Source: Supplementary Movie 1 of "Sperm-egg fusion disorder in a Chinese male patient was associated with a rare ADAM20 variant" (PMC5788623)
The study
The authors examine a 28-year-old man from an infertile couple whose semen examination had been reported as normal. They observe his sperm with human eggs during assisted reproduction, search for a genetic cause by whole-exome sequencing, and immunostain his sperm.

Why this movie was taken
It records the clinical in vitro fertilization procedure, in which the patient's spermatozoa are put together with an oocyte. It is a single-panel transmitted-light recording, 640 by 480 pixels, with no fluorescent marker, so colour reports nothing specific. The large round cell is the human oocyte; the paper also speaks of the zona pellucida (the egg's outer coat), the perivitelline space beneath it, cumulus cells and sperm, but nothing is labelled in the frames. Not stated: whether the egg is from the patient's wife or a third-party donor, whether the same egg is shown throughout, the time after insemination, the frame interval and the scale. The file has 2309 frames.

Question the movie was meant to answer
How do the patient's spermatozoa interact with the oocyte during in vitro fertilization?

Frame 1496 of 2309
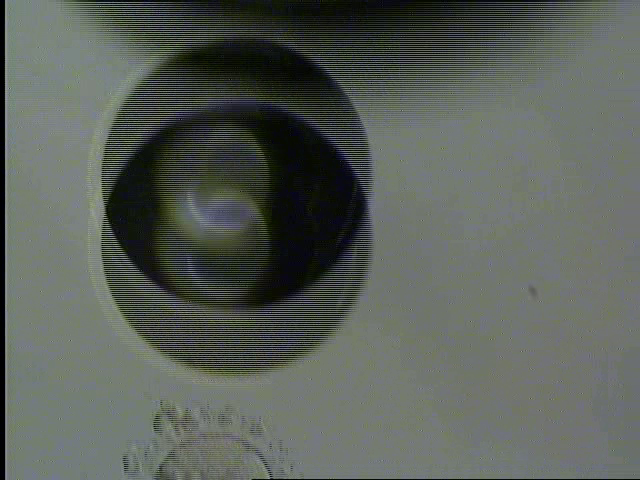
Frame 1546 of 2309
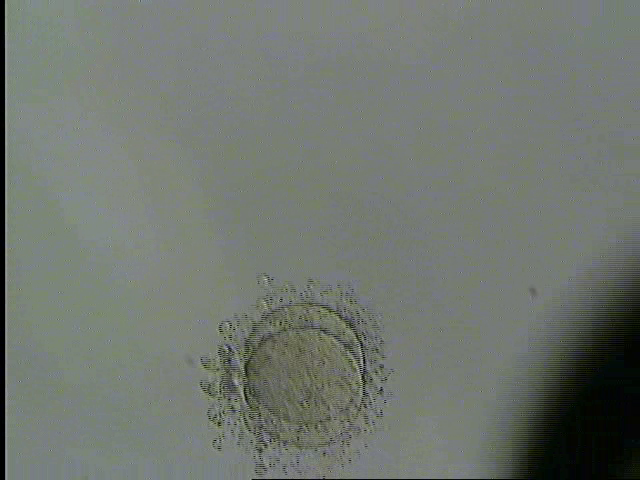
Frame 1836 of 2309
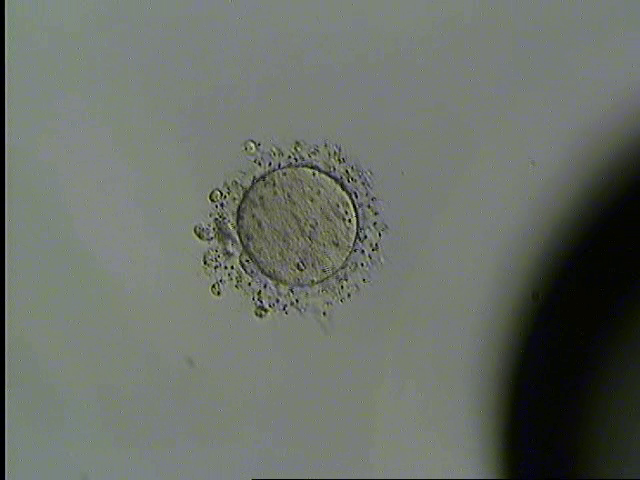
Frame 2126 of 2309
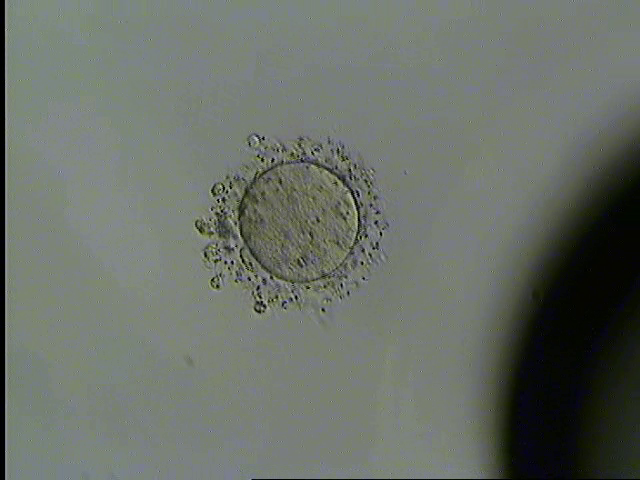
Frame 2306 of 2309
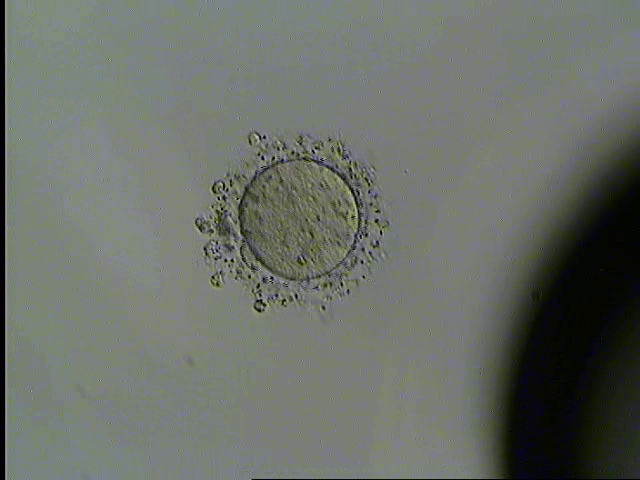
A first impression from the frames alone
Many live sperm share one perivitelline space and keep swimming without visible fusion. Seen (earlier notes): dark heads travel both ways along the plasma membrane for over 700 frames while bodies in the coat beside it stay fixed. None is seen to stop for good or disappear into the egg, and no pronuclei or second polar body appear. Established: the first fusion normally triggers cortical granule release, which alters the zona and limits further entry. Inference: these sperm have thrust and can open the zona but fail at membrane adhesion or fusion, a step that semen analysis does not test.

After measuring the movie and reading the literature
Many sperm swim beneath one egg's coat
In one human egg out of five examined, a crowd of this man's sperm lies in the thin gap beneath the egg's outer coat and keeps moving while the sperm in the coat stay put; whether they fail to fuse, and why, cannot be seen in this clip.

What this clip cannot show comes first. There is no DNA stain, dye transfer, focal series or donor-sperm control, so failure to fuse, and its cause, are untested. In normal human eggs the head of an attached sperm takes about 37 minutes to vanish; at ordinary video speed this clip lasts a minute or two.

What is seen is still striking. A human egg normally admits one sperm, and once it attaches, followers stop in the coat. In the crowded egg that fills the last third of the movie, dark heads move in a ring hugging the egg membrane: 8.6 detections per frame, against 0.1 in the coat just outside, where heads are plentiful but fixed. The rate is steady throughout. I planted artificial moving spots as a control; 94 to 99% were recovered in the coat, so its stillness is real. The ring's position is the argument for the gap beneath the coat: heads moving over the outer surface would pile up farther out. Motion occurs in every sector, most at the lower left.

The crowd is in one egg of five measured. An earlier segment that looks like a repeat is the same egg, matched by its coat pattern. Two other eggs show a few clear glides in the gap; two are ambiguous.

Several measurements go against the fuller reading. Travel in both directions is visible, but long-arc counts match time-shuffled frames, and the glide search clears its null only narrowly. No sperm can be followed for long, so 'none stops for good' is not shown; two dark spots appear parked at the membrane.

Many sperm beneath the coat implies that this egg had raised no effective block. With the authors' statements that third-party eggs also failed and that ICSI worked, a sperm-side fault in adhesion or fusion is the likeliest account, a little better than even. A fault of this one egg, or a leaky block under heavy insemination, remains possible; a minority of wild-type mouse eggs also hold sperm in the gap.

The reading is already the paper's: sperm enter the zona but do not fuse, citing this movie. Its figures and supplement show no egg and no count. Fusion-defective mouse sperm are known to gather in this gap. The proposed gene is doubtful, since mice lacking its counterparts are fertile. What is left as new is the measured location and the contrast with the fixed coat. Whether these sperm fail to hold on or fail to merge is open; zona-free eggs, scored for bound and fused sperm beside donor sperm, would decide.

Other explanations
(1) Sperm outside the zona, above or below focus: about 7%; against it the radial peak, the quiet coat and the positive control; no focal series to exclude it. (2) Drift, focus jumps or compression: about 3% for H, where neighbouring annuli are quiet; these do inflate B, B2, C and E, whose coat counts rise too. (3) Ordinary sperm caught before any fusion, or a late or leaky zona block under heavy insemination: about 20%; wild-type mouse IVF shows gap sperm in 8.2% of oocytes, though only 0.12 per oocyte; no human control. (4) Egg-side fault peculiar to this egg (immaturity, receptor or cortical granule failure): about 15%, raised because the crowd is in 1 of 5 eggs; third-party egg and ICSI statements argue against it but no data are shown. (5) One sperm already fused and the rest are supernumerary: about 10%; not excluded. Cause: ADAM20 is separate and weak: one heterozygous variant called benign or tolerated by most tools; mice lacking Adam20/25/39 are fertile (PMC11148293).

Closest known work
Nearest: PMC5788623 (source, opened), same movie and same claim; new here are only the location, count and fixed-coat comparison. PMC7093486 (opened at passages): Spaca6-null mouse sperm accumulate in the gap, 50.5% of oocytes and 1.14 sperm per oocyte against 8.2% and 0.12 for wild type; same phenotype with a proven gene and controls, other species. PMC8790511 (opened at passages): Izumo1-null rat sperm do not bind zona-free eggs; resembles the unattached reading. PMC12894720 (opened at passages): mouse gap sperm with vigorous beating but weak head adhesion fail to fuse. PMC3463667 (opened): normal human IVF, leading sperm attaches, followers halt in the zona within 10 s. PMC11148293 (opened at passages): Adam20/25/39 dispensable in mice, cites the source case. PMC7295574, PMC7261011, PMC7196805 (abstracts only): other mouse fusion genes.

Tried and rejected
Nearest-neighbour tracking for speed, long arcs and dwell: arcs over 15 px in H (39) do not exceed shuffled frames (28-39), so none is claimed. Glide search: margins above null are small in H and B2; B2 fails the coat comparison (1 band, 3 coat). Interlace combing across eggs also marks fixed edges and debris. Blob counts in B, B2, C and E: coat counts rise with drift and focus jumps. Frame montage of a glide in egg E: too coarse to settle by eye. B2 as an independent repeat: rejected, same egg. File timing: none available.

